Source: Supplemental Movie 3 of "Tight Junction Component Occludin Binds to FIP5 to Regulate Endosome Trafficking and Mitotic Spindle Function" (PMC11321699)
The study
The authors ask what the tight junction protein Occludin (gene Ocln) does in mouse mammary epithelium, using mutant mice and cultured HC11 cells, a mouse mammary epithelial line in which Ocln was knocked out with CRISPR-Cas9.

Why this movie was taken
It belongs to a set of time-lapse recordings following chromosomes and the mitotic spindle in control and Ocln-null HC11 cells. From the text and the label in the frames, this one is of Ocln-null cells; the genotype itself is not printed. Green is most likely H2B-eGFP (chromosomes), knocked in at the H2b gene; red is most likely the live tubulin dye SPY650-tubulin (microtubules); the grey background appears to be transmitted light. There is a single panel. The printed clock, read as h:min:s, runs from 00:00:00 to 02:41:00; with about 24 distinct frames this suggests roughly 7 min between images. No scale is given for the movie. The caption printed at the bottom is the authors' own label; describe what you see independently of it.

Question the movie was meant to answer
How do the chromosomes, the spindle and the cell body behave over time as a cell without Ocln goes through mitosis?

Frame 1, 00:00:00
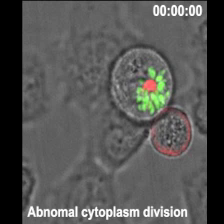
HC11 mammary epithelial cells normally round up for mitosis, condense their chromosomes and build a two-poled spindle from microtubules grown at separated centrosomes. Once sister kinetochores attach to opposite poles, the chromosomes align and separate, and the spindle midzone and asters position an actomyosin ring that cuts the cytoplasm between them. Occludin is best known as a membrane protein of tight junctions; this recording asks whether spindle assembly and division still work in cells presumably lacking it.

The central cell is already in a prometaphase-like state: it has rounded up, while most neighbours remain flat, and H2B marks separate, rod-like condensed chromosomes rather than a smooth nucleus. They radiate around one compact tubulin focus, with no metaphase plate or second pole visible. This suggests a monopolar spindle, with centrosomes that have not separated, or have collapsed together. A bipolar spindle seen end-on, or a second pole out of focus, could look similar, so one frame cannot decide. The whole array also sits off-centre, near the cortex beside a small, round, granular neighbour. That neighbour has tubulin-dye signal at its rim and no visible H2B; it may be a dying cell or a cell fragment, but its origin is unknown.

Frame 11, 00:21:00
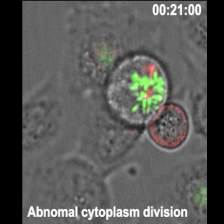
The cell is still in prometaphase, and its microtubules are no longer gathered at a single visible focus. Over the first 14 min the focus moves out of the chromosome rosette toward the cortex beside the granular neighbour and widens into a cone, with the chromosomes in view on one side, like a half-spindle. By 21 min tubulin marks two sites: a fan near the opposite cortex and a smaller focus among the chromosomes.

This weakens my monopolar reading: two poles may have been stacked in depth, or separated late. Neighbouring nuclei come into view as the focal plane shifts, so the images cannot tell spindle rotation or pole separation from a change in depth.

H2B still marks scattered rods with no metaphase plate or anaphase, and the cell stays round. Unattached or wrongly attached kinetochores are probably keeping the spindle checkpoint active, although 21 min alone is not clearly an abnormal delay.

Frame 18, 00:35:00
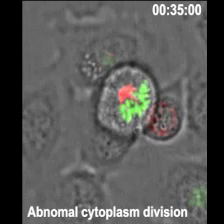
The spindle has reorganised into one broad, one-sided microtubule array, and the chromosomes have gathered into a curved band against it. By 28 min tubulin is concentrated on the cell-centre side of the chromosomes, with thin fibres running among them. By 35 min it is a dense cone, and H2B forms a tighter arc between this cone and the cortex beside the granular neighbour, where no matching tubulin cone is visible.

This brings back the monopolar-like reading that I had weakened at 21 min. In monopolar spindles, kinetochore fibres and chromokinesin pushing hold chromosomes in an arc at a distance from the pole. A tilted bipolar spindle with its second pole out of focus would still fit, and the bent band could then be an imperfect plate.

No sister separation or furrow is visible, so the checkpoint is probably still unsatisfied. The cell is slightly less round, and the chromosomes remain off-centre, perhaps because cortical pulling on the spindle is unbalanced.

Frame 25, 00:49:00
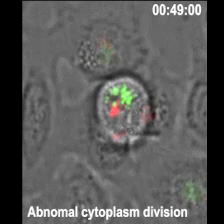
The cell is still in prometaphase, and its spindle keeps changing direction without showing two settled poles. At 35 min the tubulin cone faced chromosomes lying toward the granular neighbour. By 42 min a smaller cone lies on nearly the opposite side of the chromosomes, which form loose clumps, and by 49 min they lie against a different stretch of cortex, with the cone on their cell-centre side.

A one-poled spindle pulled by cortical dynein would probably lack a stable axis and could swing like this. But a half-turn within 7 min is also what a tilted bipolar spindle would show if its other pole came into view: the granular neighbour loses its sharp outline over the same interval, so the focal plane has probably moved, as it did at 21 min. In a companion recording, an Ocln-null spindle looked one-sided in one image yet had two poles 3 min before and after. The monopolar-like reading therefore gains nothing here.

A faint tubulin patch at the far cortex, across chromosome-free cytoplasm, might be a detached aster, but could equally belong to a neighbour. There is no plate, furrow or clear sister separation; continued checkpoint signalling would explain the wait.

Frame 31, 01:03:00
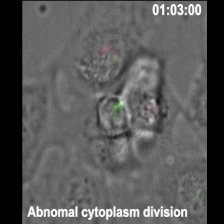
The cell body breaks abruptly into unequal lobes, without a visible metaphase plate or anaphase beforehand. At 56 min it is still rounded in prometaphase, with condensed chromosomes arched around one tubulin cone and no second pole in view. The faint far-cortex patch is gone, so it gives no support for a detached aster. Seven minutes later, a sharp boundary separates a small compartment holding the only H2B in view from a larger, elongated lobe without visible chromatin; more lobes bulge below. The granular, tubulin-speckled patch within the larger lobe lies where the granular neighbour had been, so part of that lobe may be the neighbour rather than this cell.

Cortical actomyosin has presumably contracted, but what the chromosomes did is not recorded. H2B in view is now small and dim and the tubulin cone has vanished, so most of the chromatin is probably out of focus. Anaphase can fit between two images: in a companion Ocln-null cell it began within one 3-min interval. Furrowing is also known from cells forced out of mitosis with a monopolar spindle (PMC3672163), so checkpoint slippage with a misplaced furrow is plausible. Violent blebbing, perhaps from early cell death, would also fit. Whether the lobes are truly separated remains unknown.

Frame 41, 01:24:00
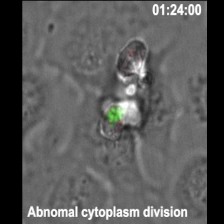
The cell's cortex is now contracting violently and the cell body keeps changing shape. By 01:10 small blebs cover the chromatin-containing compartment, and the larger lobe has broken up into a granular cluster of blebs. By 01:17 large lobes flank a central body, and by 01:24 they have rearranged into a chromatin-containing body, a small round fragment and a distant lobe with faint tubulin-dye signal but no visible H2B. That distant lobe is granular and about the size of the early granular neighbour, which could have been pushed there.

Blebs form where actomyosin pressure pushes membrane away from a weakened cortex. A single furrow should deepen in one place, so this shifting shape favours uncontrolled contractility over an orderly pinching-off. Apoptotic blebbing is plausible, but so is extreme blebbing during mitotic exit; no death marker is available. A companion recording shows another cell of this set bursting into large lobes after a long prometaphase.

H2B forms one clumpy mass at 01:10 and again at 01:24, but none is in view at 01:17, so focus decides what can be seen and a second mass could be missed. Weak tubulin lies beside it, with no recognisable spindle. Thin cytoplasmic bridges may still join the lobes.

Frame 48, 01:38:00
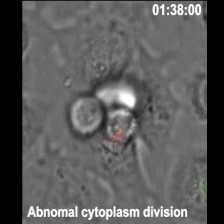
The cell remains broken into lobes and is still changing shape, and no orderly sharing of its cytoplasm between two daughters can be seen. By 01:31 the distant lobe is gone from its old place and a smooth, round body sits to one side, with a smaller body between it and the chromatin-containing part. By 01:38 the round body lies against that part, beside a bright, curved lobe. The round body has nearly the diameter of the early granular neighbour, so it could be that neighbour moved aside by the contractions; the distant lobe, rounded up and swung round on a tether, would also fit, and 7 min gaps leave its identity unsure. It shows no H2B. Its smooth outline argues against lysis. The curved lobe is so blurred that it must lie well away from the focal plane, so its lack of H2B says nothing about whether it holds chromatin.

H2B fades to a trace, while tubulin persists as a band and then an irregular patch, with no recognisable spindle or midbody. A flat neighbour's H2B appears meanwhile, so focus has probably dropped toward the substrate, and the fading is not evidence of chromatin loss.

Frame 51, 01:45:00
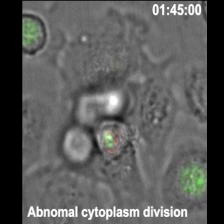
All the chromatin in view lies in a single compartment, and the cell's microtubules now surround it rather than forming a spindle. H2B returns as one compact, uneven clump, clearly smaller than the flat neighbour's nucleus, which supports the view that its fading at 01:38 was a matter of focus. Tubulin lies in a weak, patchy shell around the clump, with no cone or poles visible. Mitotic exit without chromosome separation could leave this arrangement, and so could exit with the sister set hidden in another lobe, or apoptosis, in which other cells pack their chromatin and can rebuild microtubules beneath the cortex. The compact H2B does not yet look like a re-expanded interphase nucleus.

The chromatin-containing body has a smoother, rounder outline, so blebbing may be easing there. The round body swings partway around it, and the bright lobe changes from a crescent to a bent shape. Neither shows H2B, but the bent lobe is still far out of focus and cannot be called chromatin-free. Staying clustered while moving suggests tethers or adhesion, although no bridge can be resolved.

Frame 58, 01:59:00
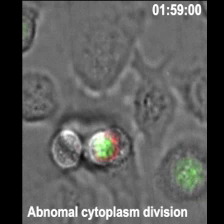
The cell is settling into rounded compartments, and the only chromatin in view is in one of them. Between 01:45 and 01:59 the H2B clump becomes broader, rounder and brighter. Tubulin first strengthens beside it, then forms a crescent along the side facing away from the chromatin-free body, with no spindle poles or midbody resolved. A nucleus reforming after mitotic exit, with microtubules pushed to one side, would look like this, whether it holds all the chromosomes or one separated set. Apoptotic chromatin would more often shrink or fragment, so mitotic exit gains a little support, although changing focus could enlarge the signal and no nuclear envelope is marked.

The bent lobe broadens, then leaves only a pale, blurred trace behind the two bodies; it may have retracted or left focus. The round body now shows granular contents crossed by a dark band, so its smooth interior at 01:38 was probably defocus, and it could well be the early granular neighbour. The pair resembles two daughters, but only one contains visible H2B.

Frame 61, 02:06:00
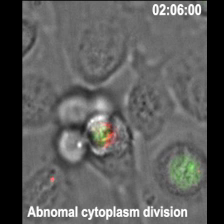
The cell still has several rounded cytoplasmic compartments, and only one shows chromatin. Two smooth round bodies and a small bright bleb now cluster beside the chromatin-containing body, all without visible H2B. This weakens the idea at 01:59 that the bent lobe had retracted: it more likely left focus and has returned rounded up, although a fresh bleb could look similar. If one of the round bodies is the early granular neighbour, only the other need come from this cell, and it is still too blurred to be called chromatin-free.

Microtubules keep their crescent on the side of the chromatin facing away from these bodies, so the arrangement has lasted at least 7 min. Its fibres now partly overlap the H2B, but no second pole, midzone or midbody is resolved. This would fit an interphase-like array beside a reforming nucleus, yet a persistent one-sided spindle remains possible. H2B is dimmer and patchier while the flat neighbour's nucleus looks broader, so a focus change is likelier than chromatin loss.

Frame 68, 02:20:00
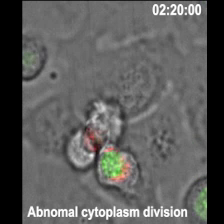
The chromatin-containing part of the cell now looks more like an interphase cell than a mitotic one. From 02:06 to 02:13 H2B brightens and the microtubules extend into a curved band around one side of it. By 02:20 H2B forms a broad, rounded, finely mottled mass with microtubules around its outer margin, in a smoother, slightly angular body that may be starting to spread. A nucleus decondensing after mitotic exit fits this better than apoptosis, in which chromatin would be expected to shrink or fragment, and it weakens the persistent-spindle idea from 02:06. Focus still varies, so true growth is uncertain.

The pale lobe comes closer to focus as a ruffled, granular body, and the round body beside it looks like a crescent. Between them, tubulin marks a small compartment with a weak but real trace of H2B. This is probably the edge of a second chromatin mass just out of focus, which would mean that this cell's chromatin lies in two places; a chromosome-poor cytoplast that kept microtubules is still possible. No midbody is resolved.

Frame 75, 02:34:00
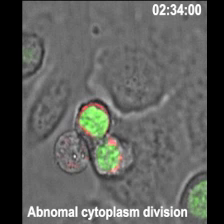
The dividing cell now appears to have two chromatin-containing daughters, not one. By 02:27 a second broad, mottled H2B mass comes into view beside the first, wrapped in microtubules, where the blurred pale lobe and then the tubulin-rich compartment with a trace of H2B had been. It persists at 02:34, so the second mass was probably there earlier but out of focus. An unrelated cell moving in is less likely.

How the chromatin came to lie in two places was not recorded. A bipolar anaphase around 01:03, on a spindle whose second pole was hidden, would do it. So could a single mass partitioned among contracting lobes: in a companion recording of abnormal division, one chromatin mass is drawn out into several cell lobes with no plate beforehand. Both masses look like interphase nuclei with microtubules around them, which fits mitotic exit better than apoptosis. The newly seen nucleus looks about 1.3 times larger in area and brighter, with only a thin cytoplasmic rim. This could mean unequal sharing of chromosomes and cytoplasm, but depth could also explain it.

The third round body, now sharply focused, shows vesicles and speckled tubulin dye but no H2B. Its size and texture match the early granular neighbour, the likelier identity; a cytoplast shed during the blebbing is not excluded.

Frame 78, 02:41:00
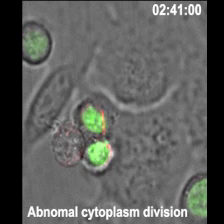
The cell ends the recording as two chromatin-containing daughters beside one body without visible H2B. Both H2B masses persist as mottled, interphase-like nuclei, supporting mitotic exit over apoptosis, though not showing how the chromosomes were shared. Their apparent inequality has largely gone: the nucleus that looked larger and brighter at 02:34 is now more angular and close in area to its partner, which is rounder and slightly brighter. My suggestion of unequal chromosome sharing therefore loses support; depth and nuclear orientation probably explain much of the difference, though H2B brightness here cannot measure ploidy.

The newly seen daughter's microtubules now form a straight bundle along its nucleus, pointing toward tubulin at its sister's edge. This could be an interphase bundle or the remains of an intercellular bridge, but no midbody is resolved, so abscission is unproven. Its cytoplasm looks broader, perhaps from early spreading, while its sister stays round.

The third body remains granular and speckled with tubulin dye; it is probably the early neighbour, but this is not proven. One cell cannot link these defects to Occludin loss.

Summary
A dividing epithelial cell must attach sister chromosomes to two spindle poles, then confine actomyosin contraction to one furrow between the separated sets. This cell was already rounded, with condensed chromosomes, at 00:00. It stayed in prometaphase until at least 00:56, its chromosomes mostly arched around one tubulin focus or cone whose direction changed and twice nearly reversed (by 00:21 and 00:42). No metaphase plate or anaphase was seen, although a second tubulin site appeared at 00:21.

By 01:03 the cell body had broken into unequal lobes; small blebs covered it at 01:10, and large lobes rearranged through 01:24. From 01:31 to 02:20 rounded bodies regrouped around one visible chromatin mass, which came to look interphase-like with microtubules at its margin, while a blurred lobe beside it stayed out of focus. A second mass left a trace at 02:20, was clear at 02:27, and both persisted to 02:41. The cell therefore left mitosis as two chromatin-containing parts rather than dying or keeping one nucleus. Whether a hidden anaphase separated the chromosomes or contracting lobes divided one mass was not recorded. The granular third body without visible H2B is probably the original neighbour.

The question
The movie answers this partly. Chromosomes stay condensed and off-centre without visible alignment for at least 56 min (00:00–00:56). In a companion recording, a control cell took about 21 min and an Ocln-null cell about 27 min from free condensed chromosomes to anaphase, so this one is slow. The spindle looks one-sided and unstable (clearest at 00:00, 00:35 and 00:49), but that null cell's spindle also looked one-sided in one image between two that showed two poles. The cell body then divides abnormally, through unequal lobes and prolonged reshaping (01:03–01:38) rather than one orderly furrow. Two interphase-like nuclei of similar size are present at the end (02:27–02:41), so mitotic exit is well supported. Anaphase, equal chromosome sharing and abscission are not shown, and true monopolarity is unproven. With one cell and an unprinted genotype, the movie cannot attribute the behaviour to Occludin loss.

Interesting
1. The spindle looks one-sided and changes direction, yet two nuclei result. Centrosomes may separate late, or a bipolar spindle may be tilted and poorly anchored, its two poles coming into focus in turn. In neural cells Occludin binds NuMA, and loss of the full-length protein weakens astral microtubules and prolongs M-phase (PMC6890460), which makes poor anchoring attractive. I am sure that the visible direction changes, unsure whether the spindle itself turns. Test: three-dimensional imaging with centrosome and kinetochore markers, plus cortical NuMA/dynein, in control, null and Occludin-rescued cells.

2. The cell body breaks up and reshapes for at least 20 minutes around division, with many small blebs at 01:10. Contractility may escape its normal confinement to the equator, perhaps through misplaced spindle signals or weak membrane–cortex attachment. It may also divide the chromatin: a companion recording of abnormal division shows one mass drawn into several lobes. I am confident of the blebbing, not its cause. Test: live myosin II, active RhoA and phosphorylated ezrin staining, with a caspase reporter to exclude apoptosis and faster z-stacks to catch any anaphase.

3. A granular body with tubulin dye but no visible H2B ends beside the daughters. It matches the early neighbour in size and texture, so I favour that identity with moderate confidence. The two daughters look only about half the mother's diameter, where an equal split of a sphere would give about four-fifths, so some cytoplasm could have been shed, although flattening and section depth may explain this. If the body is the neighbour, its contact might also bias spindle position. Test: membrane labelling of single cells, and divisions compared with and without such contact.

